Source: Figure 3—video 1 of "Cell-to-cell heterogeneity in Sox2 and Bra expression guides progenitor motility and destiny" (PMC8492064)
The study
The authors study progenitor cells at the posterior end of bird embryos, which contribute to the neural tube and the presomitic mesoderm. They examine the transcription factors Sox2 and Bra in these cells, and how the cells move.

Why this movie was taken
It is part of the basic description of cell movement, with no change to Sox2 or Bra. A quail embryo was electroporated at about stage HH5 with H2B-GFP, so only the cells that took up the DNA have green nuclei; bright field is shown in blue. Single panel, ventral view of the posterior region, 10x objective, live wide-field imaging from about stage HH8 towards HH12, one image every 6 min (focused from 10 Z levels). Outlines mark hand-drawn regions, repositioned over time by manual tracking: yellow, progenitor zone; red, nascent presomitic (paraxial) mesoderm; green (looks teal), neural tube. Cell tracks take their region's colour. No clock or scale bar is visible in the frames supplied; whether tracks are raw or corrected for tissue motion is not stated.

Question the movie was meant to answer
How do labelled cells in the three regions move over time, and do the regions differ in speed or direction?

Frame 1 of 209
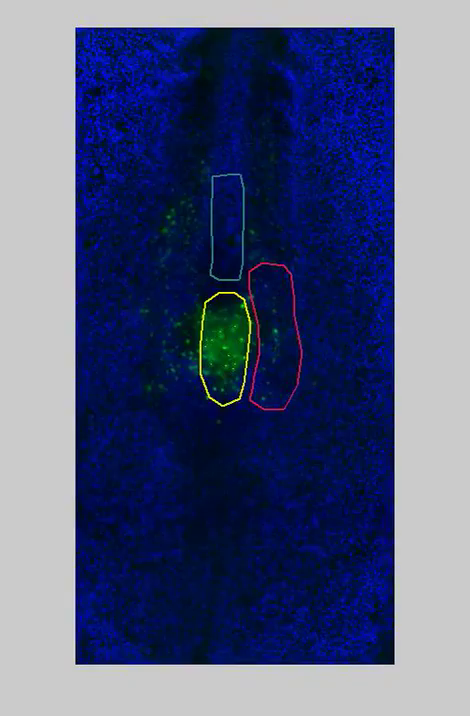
The tail end of this quail embryo is where the body axis is built, from progenitors that supply both neural tube and presomitic mesoderm. In bird and mouse embryos, many of these cells co-express Sox2 and Bra. Higher Sox2 generally accompanies neural fate. Bra favours mesodermal fate, in which cells leave the epithelium, ingress and migrate as loose mesenchyme, while neural cells stay in a cohesive epithelial sheet. As the axis elongates, the progenitor zone shifts tailward and leaves descendants behind it. The movie asks whether cells in the three territories differ in speed or direction. H2B-GFP marks nuclei and passes to daughters, but reports neither Sox2 nor Bra, so fate must be inferred from position.

At the start, labelled nuclei are densest in the midline progenitor zone, where crowded and out-of-focus nuclei merge into a glow. Scattered nuclei already flank it on both sides, including a few in the outlined nascent mesoderm; these probably descend from electroporated cells that ingressed between about HH5 and HH8. The outlined neural tube, just headward of the progenitors, has almost no visible label, so nuclei appearing there later could reveal progenitor contribution. No tracks are drawn yet, so motion cannot be judged.

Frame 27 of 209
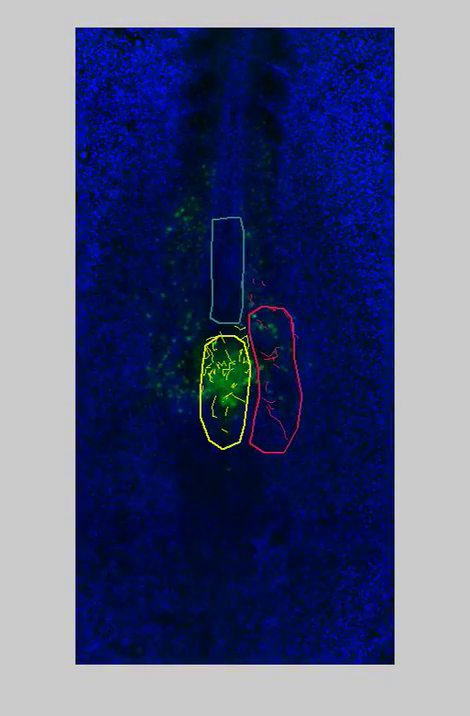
The axis is elongating: over about 54 minutes (each image is shown for three frames) the labelled progenitor mass moves tailward by just over a third of the progenitor zone's length. The outlines are moved by hand, but the H2B-GFP glow shifts too, while somites and labelled cells beside the neural tube further headward stay almost in place along the axis. The progenitors are therefore being displaced relative to older tissue, probably by growth and rearrangement of the tissues around them as well as their own movement. On the flank opposite the outlined mesoderm, labelled cells also shift toward the midline by roughly 15% of the zone's width, so presomitic mesoderm is converging as the axis lengthens.

Within the shared drift, individual progenitors seem to wander. Their tracks are short, often bent and point many ways, suggesting cells exchange neighbours rather than move as a rigid block. Nascent mesoderm tracks are equally varied, with a few longer ones, as expected of loose mesenchyme, but too few to compare speeds. Old paths stay drawn where they were made, so tracks now headward of their outlines do not prove that cells were left behind. The neural tube still has essentially no label, and only one short axis-parallel track at its lateral edge.

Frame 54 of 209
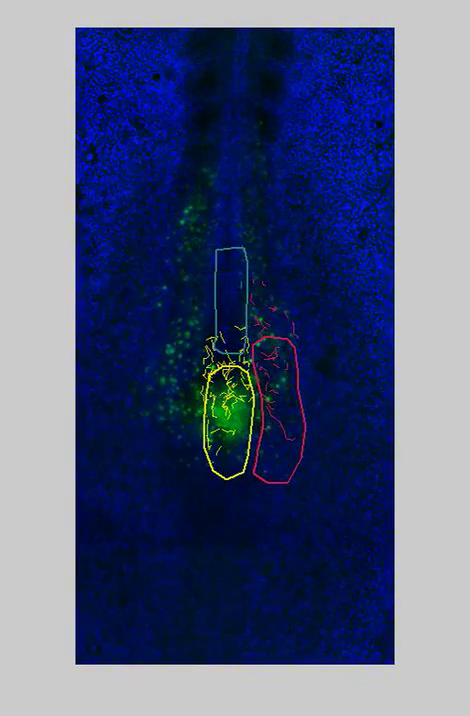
The progenitor zone keeps retreating, a little more slowly than before, moving tailward by about another quarter of its length in 54 minutes. Its labelled cells mostly travel with it, since the H2B-GFP glow keeps roughly its place within the zone while the somites further headward hardly move. The zone therefore seems to retain most of its labelled population while the axis lengthens.

Progenitor paths remain bent and varied, so local mixing probably continues beneath the shared drift. More nuclei are now evident in the nascent mesoderm, and labelled cells on the opposite flank form a more continuous stripe nearer the axis. Ingression and convergence probably both contribute, though changing focus could also reveal nuclei. The neural tube keeps its short track near the lateral edge and a second begins at its headward corner, too little to compare its movement.

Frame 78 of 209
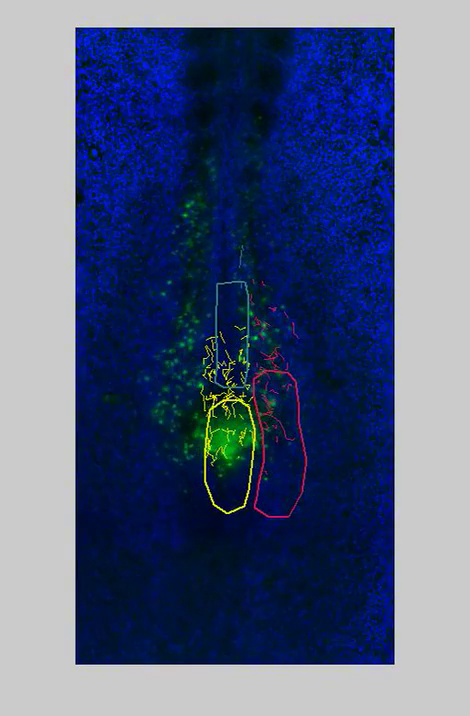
The axis has lengthened for another 48 minutes, with the progenitor zone retreating by about 30% of its length. The H2B-GFP glow moves with it and still fills mainly the headward half, so most labelled progenitors remain resident. Older tissue is no longer quite still: somites and the labelled presomitic cells behind them drift headward by about 5% of the zone's length, so the gap between zone and somites opens from both ends.

A few progenitors may now be leaving. Bright nuclei at the zone's headward border, on the nascent-mesoderm side, stayed nearly in place as the zone withdrew and now lie along the neural tube's lateral edge. They could be entering neural epithelium, but mesoderm beside or beneath it would look similar in this projection.

The neural tube also has a thin track that is straighter and more axis-parallel than the bent progenitor and mesoderm paths. Ordered movement would fit a cohesive epithelium, but so few tracks cannot establish it. Labelled mesoderm remains concentrated near the zone's headward half, probably because that is where the labelled source lies, although one nucleus with a short track now lies beside the tailward half.

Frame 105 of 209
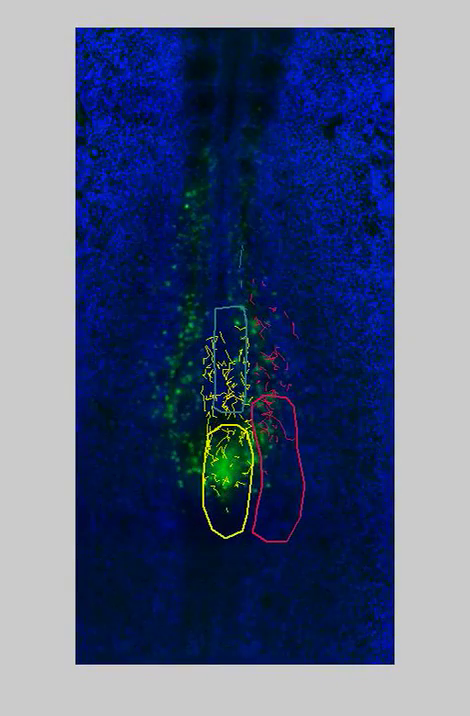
The progenitor zone continues its retreat while mesoderm accumulates alongside it, but more slowly: it moves tailward by just over a fifth of its length in 54 minutes. Somites and presomitic cells meanwhile drift headward by about 8% of the zone's length, so roughly a quarter of the new distance between zone and somites comes from the older tissue moving away. The H2B-GFP glow keeps pace with the zone, again supporting a largely resident labelled population. It also becomes narrower and more concentrated near the midline; convergence or loss of cells at its margins could explain this, as could label dilution or a focus change.

Labelled presomitic cells on the flank opposite the outlined mesoderm form a denser stripe whose tailward end reaches further back beside the zone, but this stripe hardly moves toward the axis now. Continued addition from ingressing progenitors probably explains its growth better than convergence. On the outlined side, labelled cells beside the neural tube do shift slightly medially.

New progenitor tracks remain short and bent, including one further tailward than before, so local wandering continues. The nascent mesoderm adds few tracks and the neural tube none that is clear. Labelled nuclei near the tube's lateral edge still cannot be assigned to neural epithelium, so regional speeds remain unresolved.

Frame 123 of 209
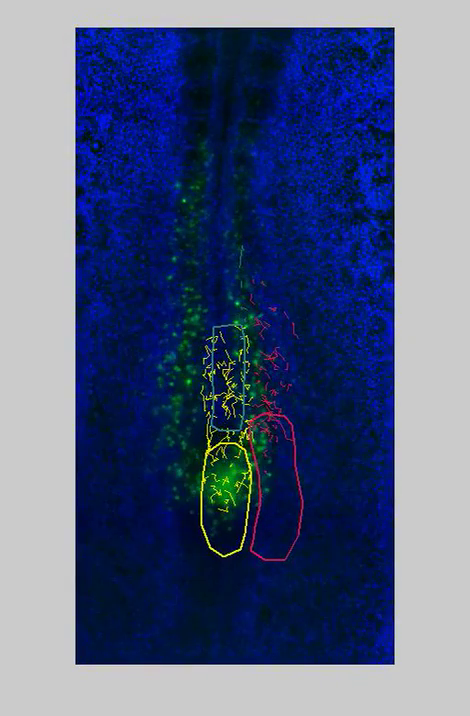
The axis continues to extend at about the pace of the previous interval: the progenitor zone retreats by roughly one sixth of its length in 36 minutes, while the somites drift headward by about 5% of that length, so there is no sign of further slowing. The labelled progenitors travel tailward with the zone, but now look broader and more granular, spilling slightly past its lateral margins. The narrowing I described last time therefore was probably at least partly a focus effect rather than sustained convergence.

Labelled mesoderm now forms a clearer stripe on the outlined side too, running beside the zone and up along the neural tube. This fits continued ingression from the progenitors, with older descendants left alongside the axis. Bright nuclei near the tube's headward corner stay behind with the surrounding tissue as its outline passes tailward, which again points to deposition, though their tissue layer is uncertain.

New progenitor tracks are still short and variously oriented, consistent with local mixing. The neural tube gains a couple of very short, oblique or bent tracks beside those bright nuclei, unlike its earlier axis-parallel ones. So ordered, straight movement cannot be assumed for this region, and regional speeds cannot yet be compared.

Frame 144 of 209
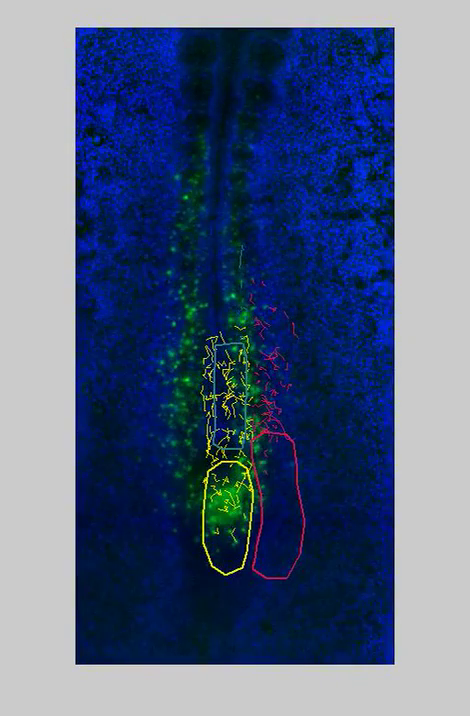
The axis keeps elongating at about the recent pace: the progenitor zone retreats about 16% of its length in 42 minutes, while somites and flanking presomitic cells drift headward by another 5% or so. The labelled progenitors travel at least as far as their outline: the glow's centre keeps its place in the headward half, but its tailward fringe reaches slightly further back in the zone. A few short, differently angled tracks also appear further tailward. Local mixing could be spreading some progenitors backward, although a slight lag in the hand-moved outline would look similar.

Headward, the paraxial mesoderm shows clearer somite blocks beside the midline, with new clefts sharpening behind the older ones. Some labelled cells lie at or just behind this level, so earlier-deposited descendants are probably nearing segmentation as new mesoderm is added behind. The labelled stripes beside the neural tube also draw closer together, most clearly where the mesoderm is youngest, which fits medial convergence.

The bright nuclei once at the neural tube outline's headward corner now lie ahead of it, carried slightly headward with their neighbours, which strengthens the case for deposition but leaves their tissue layer uncertain. The neural tube gains at most one short segment, so the regional comparison remains open.

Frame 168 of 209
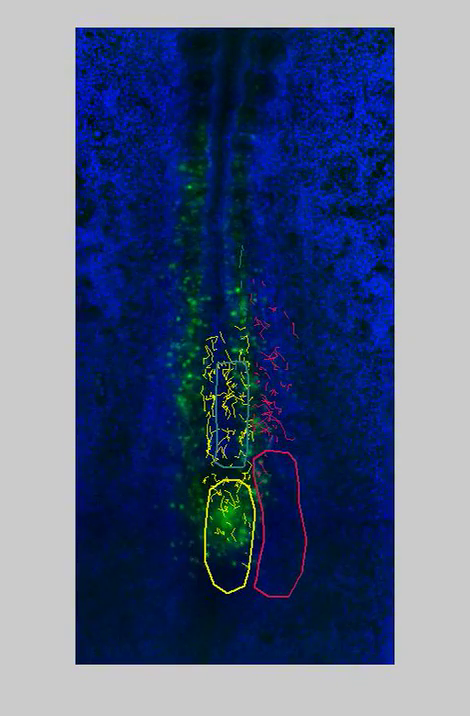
The axis keeps elongating and its flanking mesoderm is maturing. The progenitor zone retreats by about 16% of its length in 48 minutes, slightly slower than before, and its H2B-GFP population keeps up, still centred in the zone's headward half. Somites and presomitic cells drift headward by about 7% of the zone's length, so around a third of the axial separation now comes from older tissue moving away from the zone.

Further headward, somite blocks beside the midline form a longer, clearer series, so segmentation is advancing tailward through previously deposited mesoderm. Behind them, the labelled stripes beside the neural tube draw closer together, and on the outlined side a loose cluster becomes a narrow column. The change is strongest in the youngest mesoderm, which fits medial convergence and compaction, though dimming of faint outer nuclei could exaggerate it.

A few short progenitor tracks are added, including some near the zone's lateral margin. There, beside the tailward half, one or two labelled nuclei have moved sideways to the very edge of the zone and might be about to leave it. The nascent-mesoderm outline is sparsely labelled except near its headward medial edge, and the neural tube gains no clear track; regional speeds remain unresolved.

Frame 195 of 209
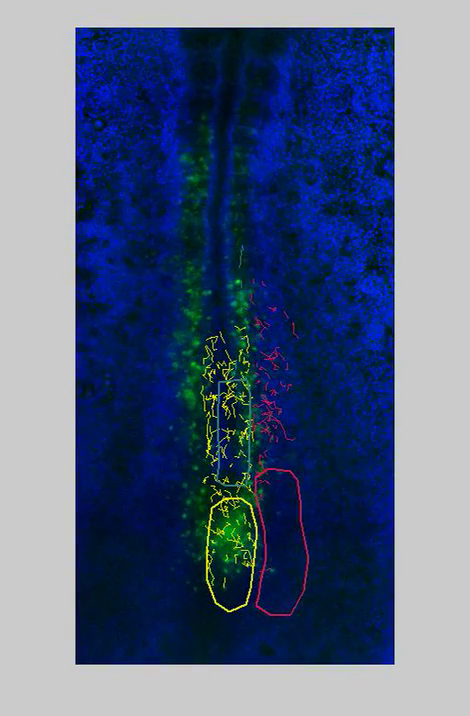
A labelled cell now appears to leave the progenitor zone sideways and enter the nascent mesoderm. A nucleus at the zone's lateral margin, beside its tailward half, moves outward through the gap between the two outlines and reaches the mesoderm's medial part over roughly 50 minutes, covering about a third to half of the zone's width. Its path, drawn late in the interval, is nearly straight and perpendicular to the axis. This is the movement expected of a recent mesodermal recruit, although two nuclei lie close together at the margin early on, so its identity there is not certain and this projection cannot show ingression itself.

Meanwhile the axis keeps elongating at nearly the previous pace: the zone retreats by about 16% of its length in 54 minutes, half of it in the first third, and somites drift headward by about 7%. The outline is moved by hand, so such unevenness may not be tissue behaviour. The H2B-GFP population keeps up, so most labelled progenitors still travel with the zone. New progenitor tracks gather near its middle and one side, with one further tailward, and most remain short and bent, consistent with continued local mixing.

The youngest flanking stripes narrow a little more and draw closer together. The neural tube gains no clear track, so its cell movement remains poorly sampled.

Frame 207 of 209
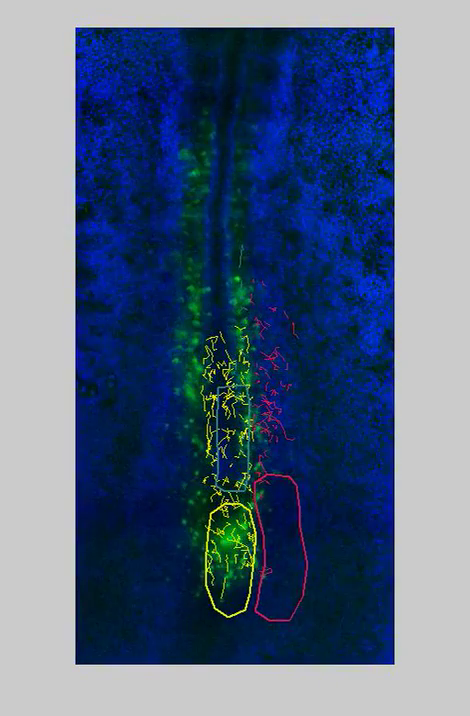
The axis is still extending, but more gently: the progenitor zone retreats by only about 4% of its length in 24 minutes, while the flanking mesoderm and somites drift headward by about 3%. Tissue separation therefore slows less than the zone's retreat alone suggests, and the interval is short and the outline hand-moved.

Within the zone, one labelled progenitor near the tailward end outruns its surroundings. Its short track lengthens into a fairly straight, axis-parallel path, covering more than twice the outline's displacement. Some progenitors therefore advance tailward within the zone, although neighbouring paths remain bent and varied.

Beside it, the cell that had moved sideways into the nascent mesoderm turns back: its straight path hooks round, and the nucleus returns toward the zone while slipping slightly tailward. Such a reversal fits unguided, local wandering of mesenchyme better than steady migration away from the midline, and shows that crossing the hand-drawn border does not by itself prove commitment. The slightly brighter H2B-GFP at the end is field-wide, so probably not new expression. The neural tube gains no track, so the three-way comparison of speed and direction cannot be settled by eye.

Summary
A progenitor zone builds the tail end of the axis by moving tailward and leaving descendants behind. The movie covers about 6.9 h: each image is held for three frames, and a companion movie's clock gives 6 min per image. The outlined zone retreated about 1.8 of its own lengths: 35% of its length per hour until 1.8 h (frame 54), 29% until 4.1 h (frame 123), 21% until 5.6 h (frame 168) and 16% thereafter. From about frame 54 somites and presomitic mesoderm drifted headward, by about 0.4 zone lengths in all, so zone and somites separated by about 2.2 lengths. The H2B-GFP population largely travelled with the zone and was still concentrated there at frame 207, so many labelled cells, or their daughters, stayed resident. Short, bent tracks suggest local mixing within this drift.

Scattered flanking cells became paraxial stripes on both sides by about 4 h, which converged and narrowed. Ingression, deposition and convergence probably all contribute. One nucleus appeared to move from the zone's margin into the mesoderm (frames 171–195), then turned back (frame 207). About five new somite clefts became visible, consistent with the 75–90 min per somite reported in chick (PMC11025740). Fate was inferred from position; the label reports neither Sox2 nor Bra.

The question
Partly answered. Progenitors move in many directions over short distances (frames 54, 123, 168, 207), with one straighter tailward path late (frame 207). Nascent mesoderm tracks are similarly varied, with a few longer ones (frame 54), and overlap too much to rank speed by eye. The neural tube has only a few thin tracks: two early ones are axis-parallel (frames 27–78), later ones very short and oblique or bent (frame 123), too few to show a preferred direction.

The three outlines shift together by nearly the same distance, so they cannot reveal regional differences. Track durations and motion correction are unknown, so track length is not speed. A real comparison needs measured, tissue-corrected tracks and several embryos.

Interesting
1. By frame 207, the neural tube outline covers ground the progenitor zone occupied around frame 54, yet its label lies mainly along the edge beside the outlined mesoderm, while the flanks are richly labelled. The electroporated progenitors may have been biased toward mesoderm or self-renewal. Moderately sure of the pattern; unsure of the cause, since ventral wide-field imaging may miss neural cells. Transverse sections stained for Sox2 and Bra, and electroporation at other positions, would test it.

2. The zone's retreat slows to about half its early rate, but its separation from the somites falls only by about a third, because the somites drift headward. In chick, elongation speeds up over the first ten somites and then declines (PMC4384752), so stage could explain this, as could culture conditions. Fairly sure for the outline and somites in this embryo. Imaging several embryos, including ones first imaged at later stages, would separate the causes.

3. In the youngest flanking mesoderm, the distance between the two labelled stripes falls by about 40% and each stripe narrows by about a third (frames 54–207), while older stripes change less. Medial convergence could be compacting tissue before segmentation. Moderately sure; loss of faint outer nuclei or focus could contribute. Photoconverting lateral cells and tracking them by confocal or two-photon microscopy would test it.

